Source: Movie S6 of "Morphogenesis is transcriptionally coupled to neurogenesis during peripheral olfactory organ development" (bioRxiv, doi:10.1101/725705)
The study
The authors film early olfactory neurons and their progenitors (EON) in living zebrafish embryos, follow single cells, and compare controls with embryos mutant for the transcription factor Neurog1, the chemokine receptor Cxcr4b or its ligand Cxcl12a.

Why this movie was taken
It is the single-cell tracking example for a cxcl12a t30516 mutant embryo. Green is GFP from the Tg(-8.4neurog1:gfp) transgene, used as a short-term label for EON; not every green cell need be an EON. Tracking followed nuclei labelled with H2B-RFP, but no red is visible in the two frames seen. Single panel, three successive parts: the acquisition, tracking of a pair of anterior EON, then a still with their tracks. Track colour marks phase: green early (12-18 hours post-fertilisation, hpf), grey late (18-27 hpf). White spheres probably mark the tracked cells. Confocal stacks every 7 min from 12 to 27 hpf; the printed clock starts at 0:00:00 and may restart between parts. Scale bar 40 µm. Orientation is not stated for the movie.

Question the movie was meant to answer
How do individual anterior EON move during the early and late phases in an embryo lacking Cxcl12a function?

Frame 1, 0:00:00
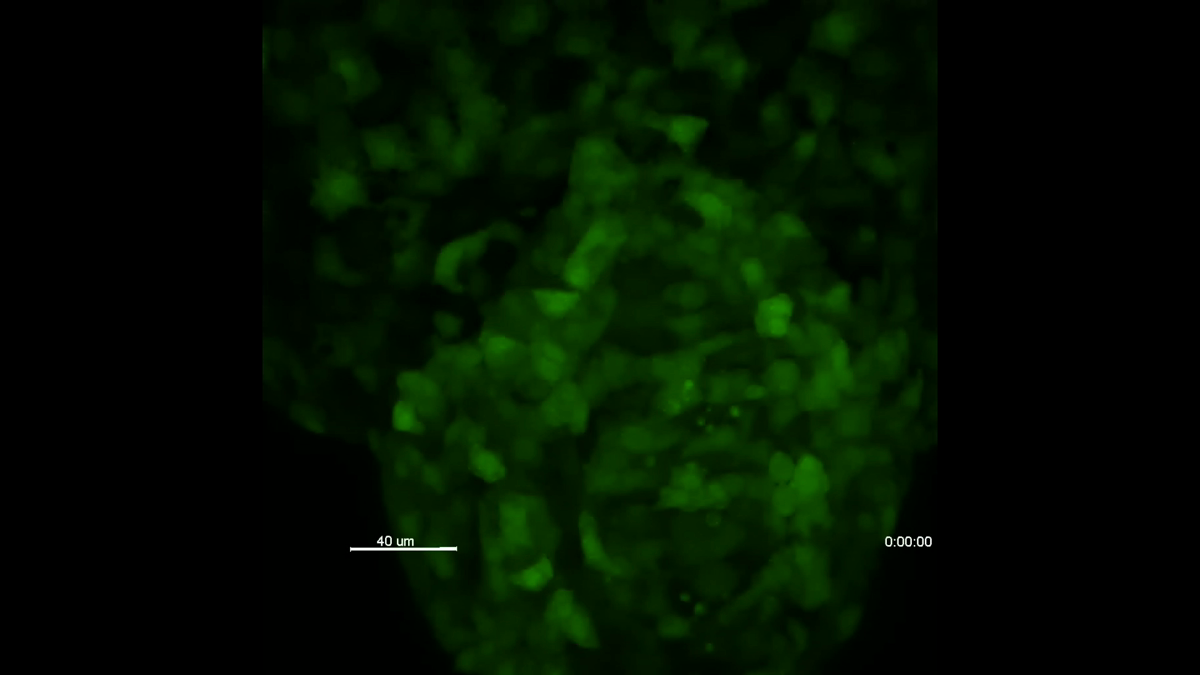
The olfactory organ begins as a scattered population. In zebrafish, early olfactory neurons (EON) and their progenitors arise in bands flanking the anterior neural plate, then converge along the head's long axis into a compact placode on each side, from which the first olfactory axons reach the telencephalon. Other work shows that Cxcl12a, secreted by nearby tissue, acts through the receptor Cxcr4b on these cells to help assemble the placode. This embryo lacks Cxcl12a function, so the test is whether anterior EON still make directed movements in the early phase, and what they do later, without that cue.

At the start, presumably about 12 hpf, the neurog1 reporter is on at uneven levels across the tissue, and no compact placode stands out. Brighter rounded or angular cells, alone or in small clusters, lie along both sides of a dimmer central region in which several cells are stretched crosswise. That region is probably the forming neural tissue, with cells elongating toward the midline. Since GFP also marks non-EON cells, brightness alone does not identify the future EON. The tiny bright spots may be fragments of dying cells. One frame cannot show a migration defect; that needs the tracks.

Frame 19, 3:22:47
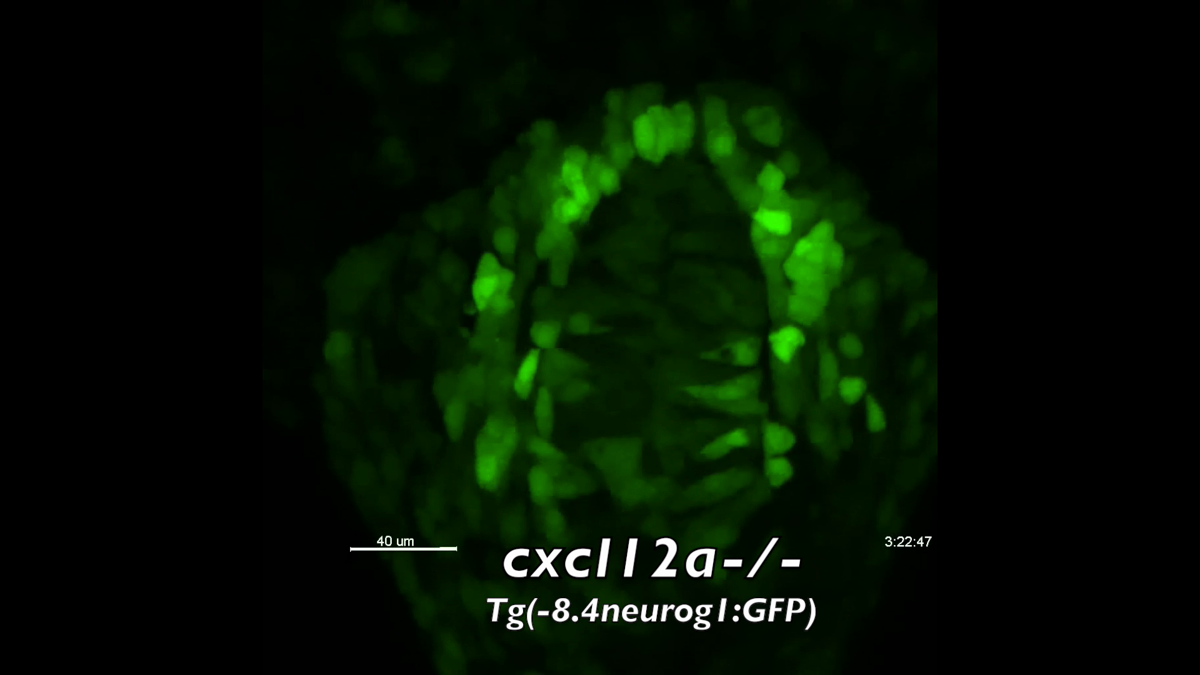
Proneural activity in this mutant is becoming concentrated along the margin of the forebrain. The neurog1 reporter rises strongly in cells that form an arch around the dim neural tissue, which rules out a uniform gain in brightness. The edge sharpens by about 1:41, and the marginal cells keep brightening afterward. Because GFP is stable, it reports both new and accumulated expression. Loss of Cxcl12a function therefore does not stop these cells from switching on the transgene. The flanking bands probably contain EON. Cells at the front of the arch could include other lineages, but in the study's control movie only two flanking bands light up at this age and the front stays dim, so many of them are probably EON lying too far forward.

Inside the edge, cells stay elongated crosswise and some taper toward the midline, as expected of neuroepithelium narrowing into a keel or tube. A rounded cell stands out near the midline from about 0:34, and by 1:30 a crosswise, two-lobed body lies nearby, which is probably the cell dividing.

Marginal cells gather into denser groups, yet the groups remain spread along the head's long axis with gaps between them. No compact placode has formed, but it is only about 15.4 hpf, so that is not yet evidence of a defect.

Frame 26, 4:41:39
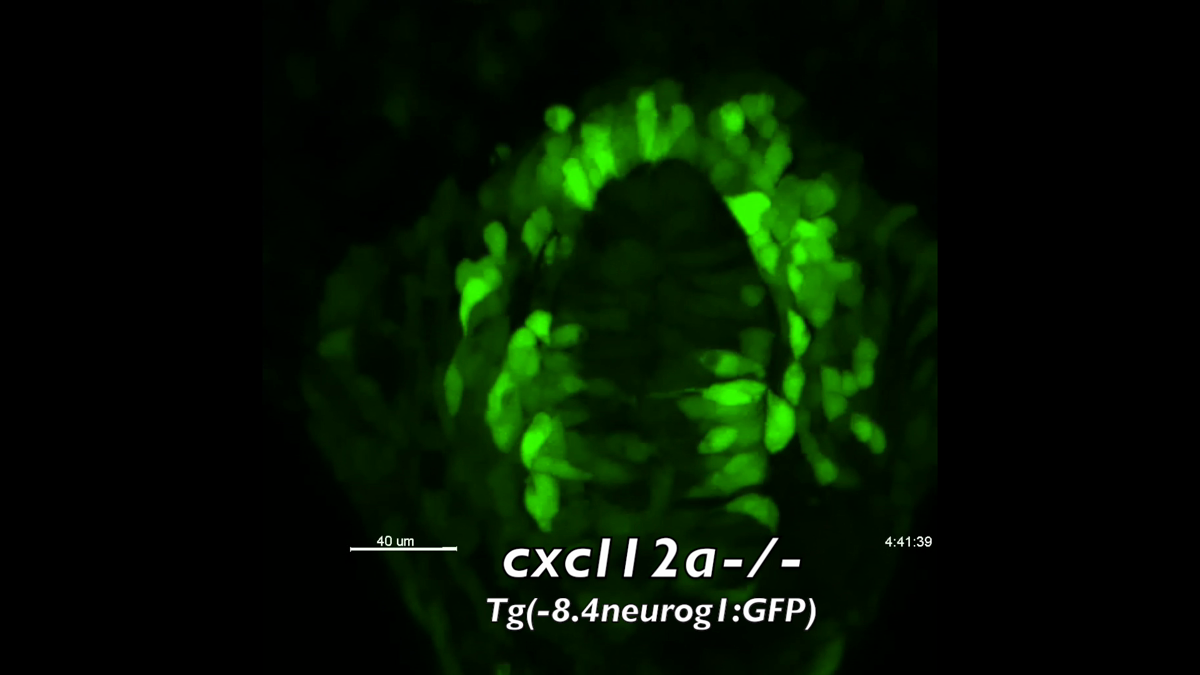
A second domain of neurog1 reporter activity now strengthens inside the brain. On both sides of its posterior part, wedge-shaped cells brighten steadily while the neural tissue farther forward stays dim. Their broad ends sit at the neural margin and their tapered processes point toward the midline, one now as a fine thread. They are probably neuroepithelial progenitors or newborn neurons still reaching toward the apical midline, so they should not be counted as EON.

Outside the brain, marginal cells are changing shape and neighbours. One very bright cell spreads from a rounded block into a wedge against the neural edge. Farther back on the same side, a rounded pair stretches into spindles lying end to end along that edge, suggesting active movement or tissue strain. Cells at the front become more columnar.

The group on that flank is now larger and more continuous, whereas gaps persist on the other. Tilt could contribute to this asymmetry, and at about 16.7 hpf it does not yet show failed convergence.

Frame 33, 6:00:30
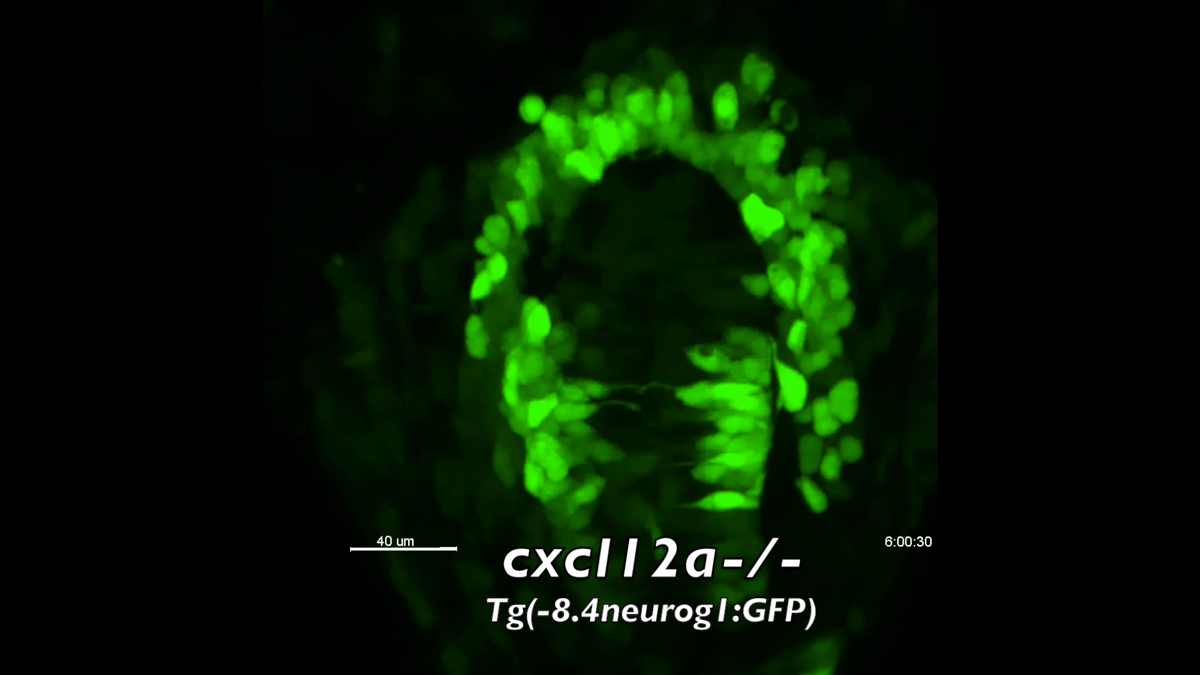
Some marginal cells are still dividing despite strong neurog1 reporter activity. The very bright wedge-shaped cell at the brain edge rounds up, pinches at the waist by about 5:15, and then remains as a two-lobed pair. This looks like mitosis, which would make it a cycling progenitor rather than a finished neuron, but without visible nuclei that is an inference.

On each flank, a cell moves forward by roughly 15 to 20 µm while the brain beside it barely shifts. One, against the neural edge, ends with a thin process pointing forward. If these are EON, some head-axis movement persists without Cxcl12a. The previously gapped flank now links to the front of the arch, yet both bands remain long at about 18 hpf, the end of the early phase.

Inside the posterior brain, reporter-positive cells pack into parallel rows, and their fine processes from opposite sides nearly meet at the midline, which supports a neuroepithelial identity.

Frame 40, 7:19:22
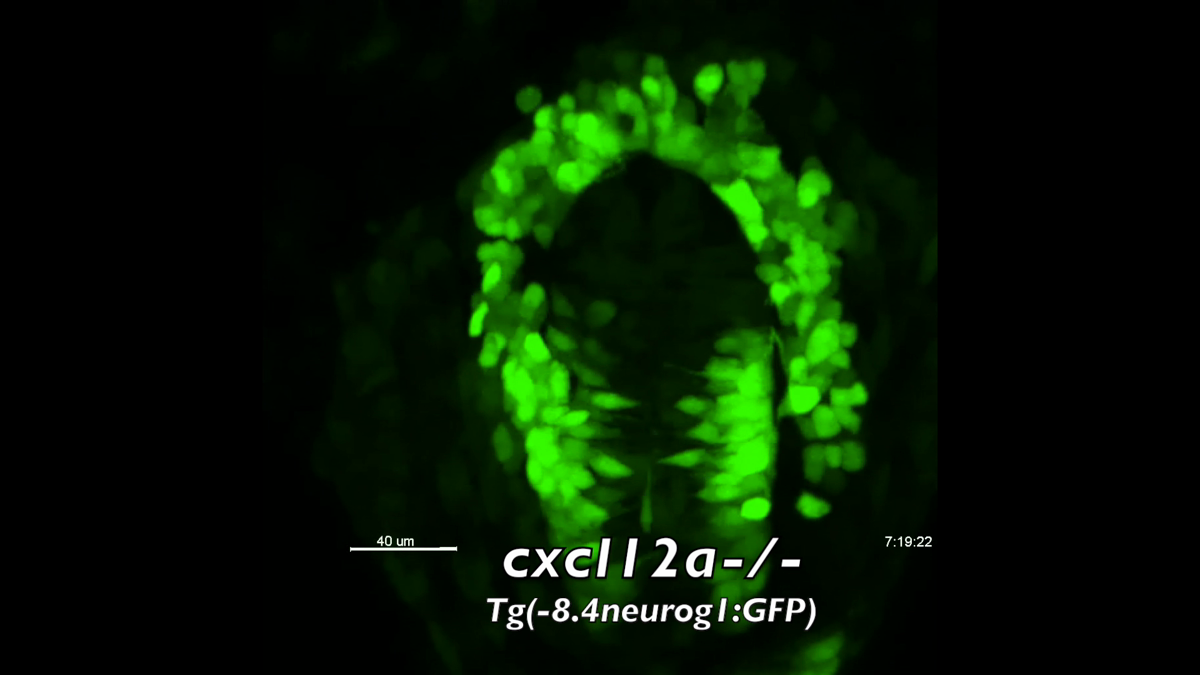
Inside the posterior brain, some cells are probably turning into neurons. One bright cell on the better-labelled side loses the taper it had pointed toward the midline: it is blunt by about 6:23 and oval at the outer, basal margin by 6:45. Dividing neuroepithelial cells usually round up apically, so this looks more like a newborn neuron detaching than mitosis. On the opposite side, weakly reporter-positive cells appear farther forward, while other spindle-shaped bodies sit nearer the midline.

Along the brain edge, movement is now mixed. The two-lobed pair stretches lengthwise along the margin, but the cell that had advanced with a forward process stops, rounds up and drifts back slightly, leaving a thin strand in front. On the other flank, cells pack into a dense anterior group, separated by a narrow cleft from those behind.

At about 19.3 hpf the rear marginal cells have not closed up, so both bands remain long. This fits incomplete convergence, but without a control or tracks it is not proof.

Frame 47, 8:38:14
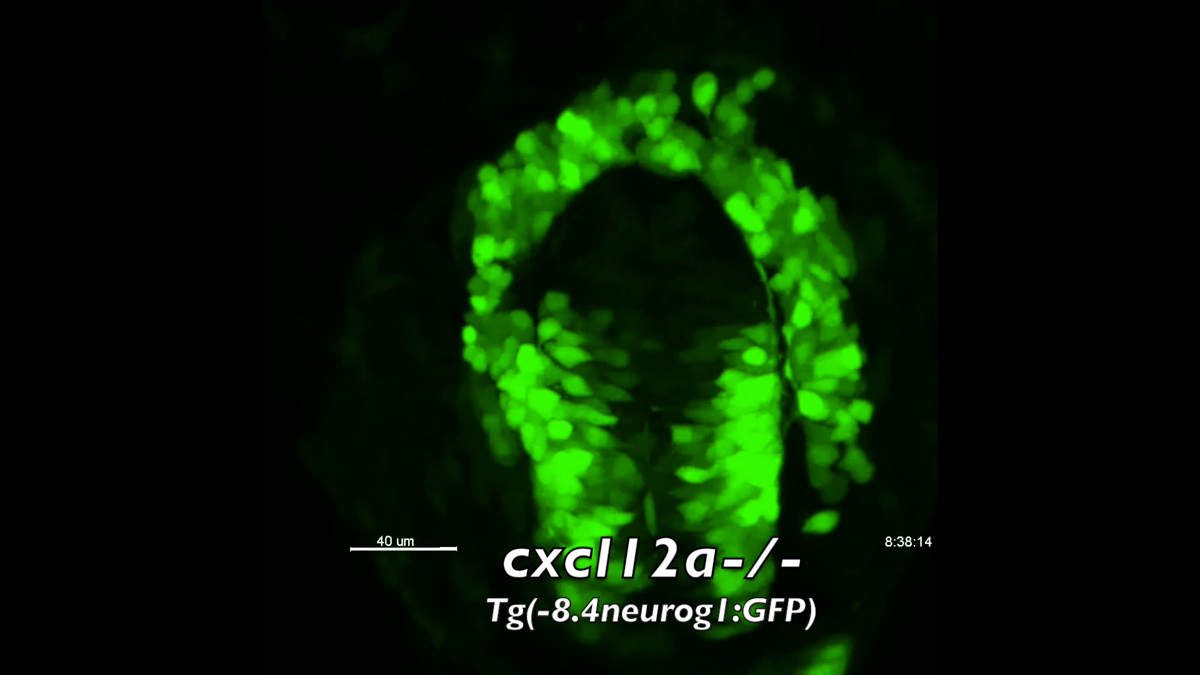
A cell next to the posterior brain appears to be growing an axon-like process. A thin strand lengthens forward along the brain edge by roughly 20 to 25 µm in 79 min, while the bright cell beside its base hardly moves. That pace is plausible for axon outgrowth and argues against my earlier reading of the strand as left behind by a retreating cell. It could be an early olfactory or other sensory axon, but a neuron at the brain margin could also be its source, since the strand's origin is hard to resolve.

Inside the brain, the outer, basal zone becomes brighter and more crowded on the better-labelled side, consistent with newborn neurons accumulating there. Opposite, reporter activity strengthens in cells farther forward.

The marginal bands stay long at about 20.6 hpf. The rearmost cells on the axon-bearing flank still trail loosely, with one isolated spindle making no forward progress. On the other flank, a narrow file of cells links the front and rear groups. Neurite growth and gene expression therefore proceed without evident compaction.

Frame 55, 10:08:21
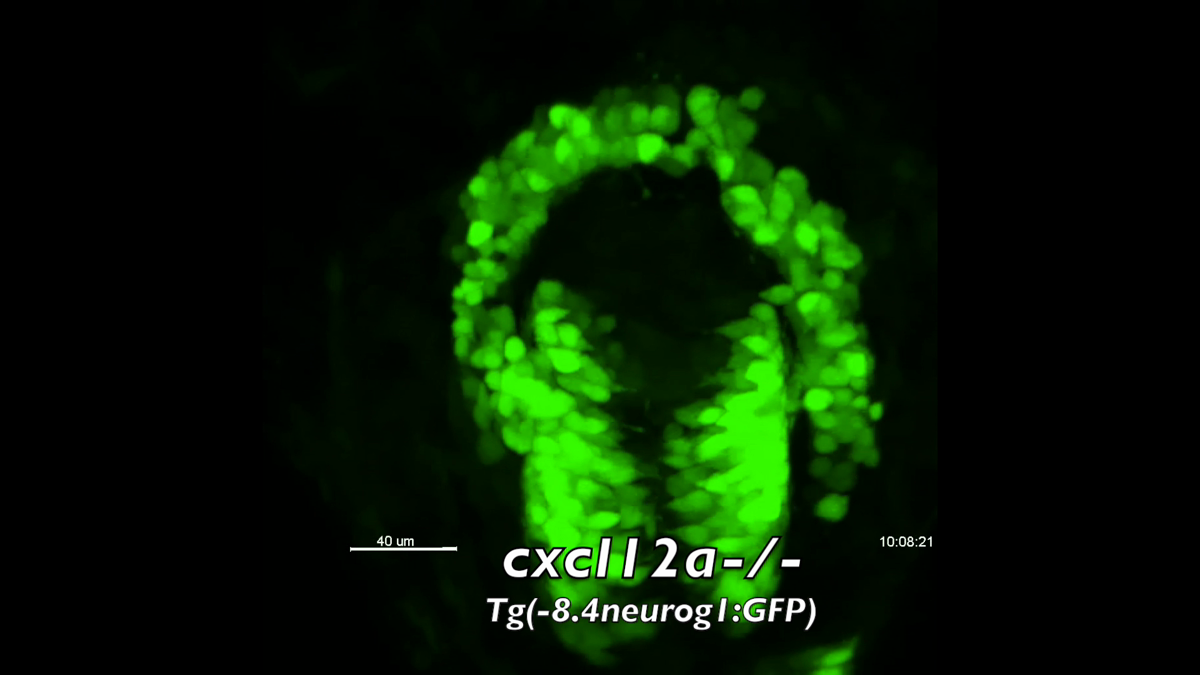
The axon-like process beside the posterior brain reaches farther, then does not persist in view. By about 9:00 it follows the brain edge roughly another 10 µm forward, and at 9:23 a faint thread lies close to the front of the brain. Its nearer part is reduced to short pieces by 9:12, these shrink to bright dots by 9:34, and at 10:08 the strand is gone. Retraction or fragmentation would fit this pattern, although a surviving axon could have left the imaged planes. The earlier idea of sustained axon outgrowth is therefore weaker.

The posterior brain keeps building its neurogenic domain. Reporter-positive cells now reach farther forward on both sides, and the better-labelled side fills with tapered cells pointing toward the midline. Probably more progenitors are activating the transgene while GFP accumulates in their descendants.

The marginal bands remain long at about 22.1 hpf, the age by which wild-type placodes have finished coalescing (PMC11666240). The isolated rear cell stays nearly still until about 9:57, then rounds and shifts forward by only about 5 µm. At the front, the arch thins to a narrow bridge on one side. Cells can still rearrange without Cxcl12a, but no compact placode has formed.

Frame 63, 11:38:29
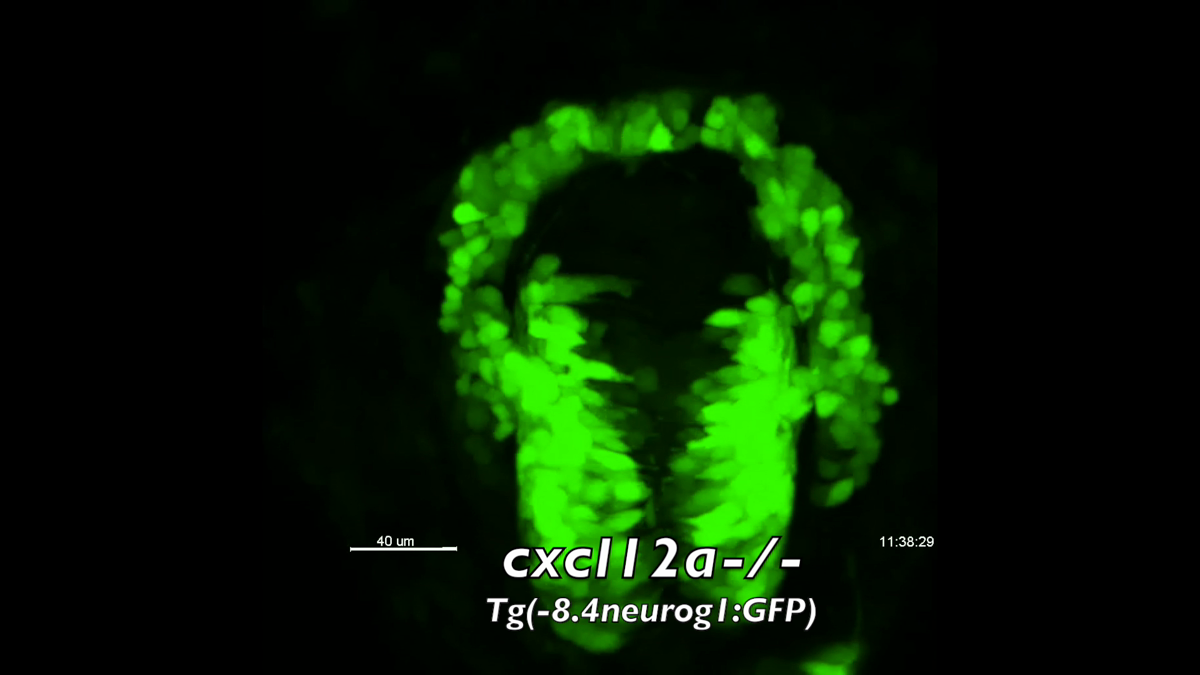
The forebrain's neurogenic domain is still advancing, now through single cells that span much of its wall. On the less crowded side, a tapered cell stands out deep in the domain by 10:42, and by 11:27 another at the domain's leading tip stretches crosswise for 30 to 40 µm toward the midline. A spindle brightens opposite it. These are probably radial progenitors or newborn neurons newly accumulating GFP, which can reveal existing processes as well as new ones.

Faint filaments appear along the brain's outer edge, on one side from about 10:19 and on the other from about 10:42, perhaps early axons, but their source is unresolved.

The front arch thins modestly, from about 27 to 23 µm, as its inner edge moves forward, through cell rearrangement, brain growth or both. One bright cell there rounds up, then becomes angular without dividing.

At about 23.6 hpf, the rear straggler has elongated and moved forward only about 6 µm. Both marginal bands remain long, which strengthens the case for incomplete convergence, still without a control.

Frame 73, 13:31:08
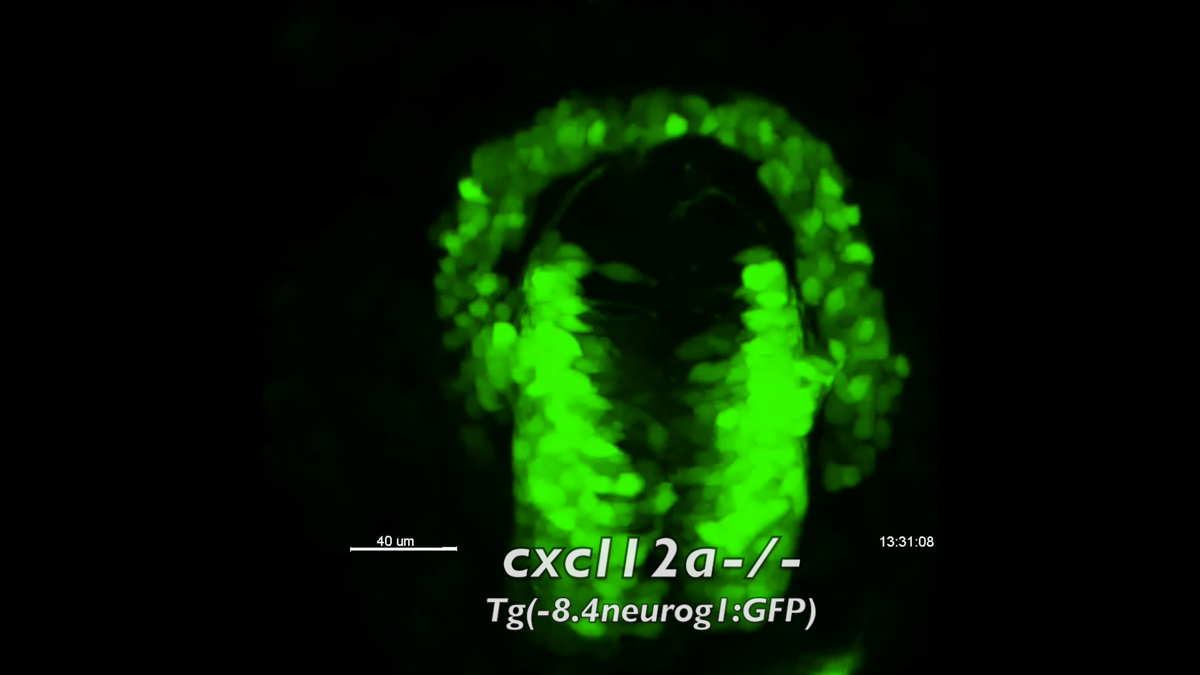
Neurons in the brain are now probably wiring it. On the better-labelled side, a filament follows the brain's outer edge forward from the neurogenic domain, extending in an arc almost to the front by 12:57. By 13:31 its leading part has turned inward and ends in a small fork that could be a growth cone. A fainter partner lies along the opposite edge. Their continuity with strands on the domain's outer face favours brain neurons, perhaps early commissural ones, over olfactory axons, though their cell bodies remain unresolved.

The cell stretched across the leading tip thins to fine radial processes, and by 13:31 a spindle-shaped body sits partway toward the midline, consistent with a soma or nucleus moving along one.

Beside the brain, a bright cell sends a branched process out to the marginal band. The front arch becomes more continuous, but rear cells advance only about 5 µm. At about 25.5 hpf the bands remain long, despite ongoing neurite growth.

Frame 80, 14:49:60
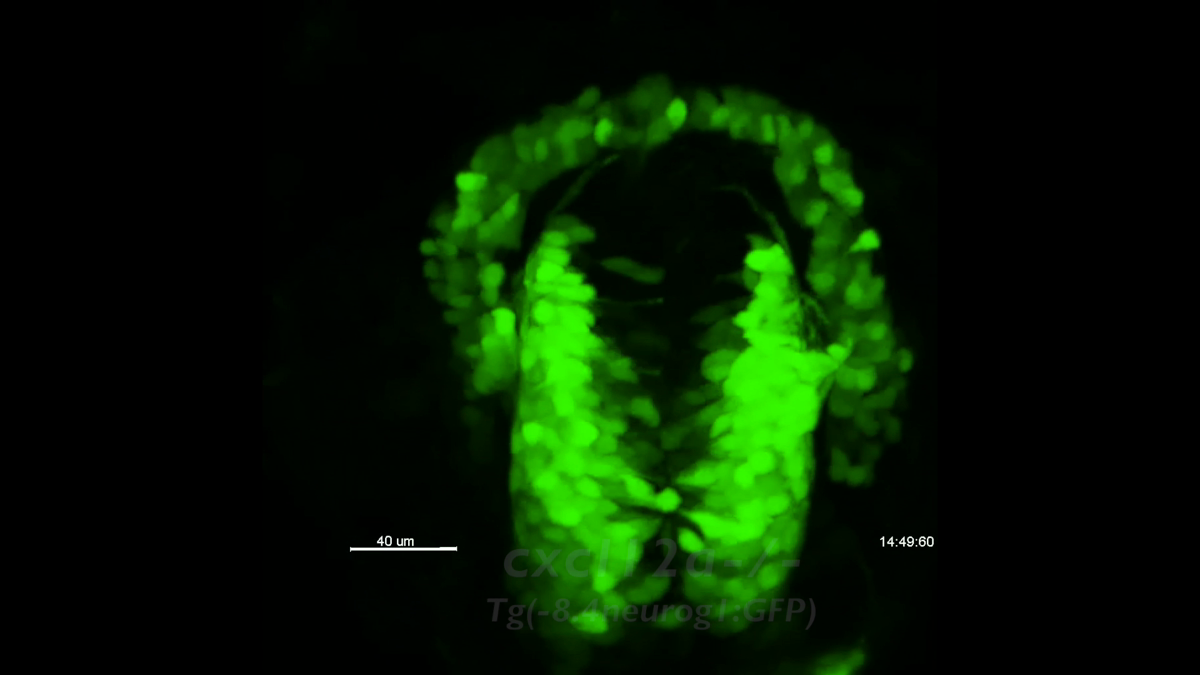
The first tracts of the forebrain keep maturing while the olfactory territory outside stays uncompacted. On both sides, the filament along the brain's outer edge brightens and thickens, consistent with more axons joining or GFP filling existing ones, and several new strands appear outside the neurogenic domain on the better-labelled side. The inward fork fades and is gone by 14:49, through retraction, or by leaving the imaged planes, so its growth-cone identity and turn toward a commissure remain unconfirmed. Similar arcs form at a similar age in the study's control movie, so this wiring does not appear to need Cxcl12a.

The soma at the leading tip shifts about 7 µm toward the midline by 13:53, rounds up, then lengthens again without visibly dividing, perhaps part of interkinetic nuclear movement. Farther back, tapered cells from both sides converge around a rounded cell at the midline, probably at the apical surface.

Rear marginal cells advance only a few micrometres. In wild-type embryos the placode has coalesced by about 22 hpf (PMC11666240), and the control movie has two compact lateral groups with no front arch, so long bands joined across the front at about 26.8 hpf fit impaired convergence; the tracks must show which phase fails.

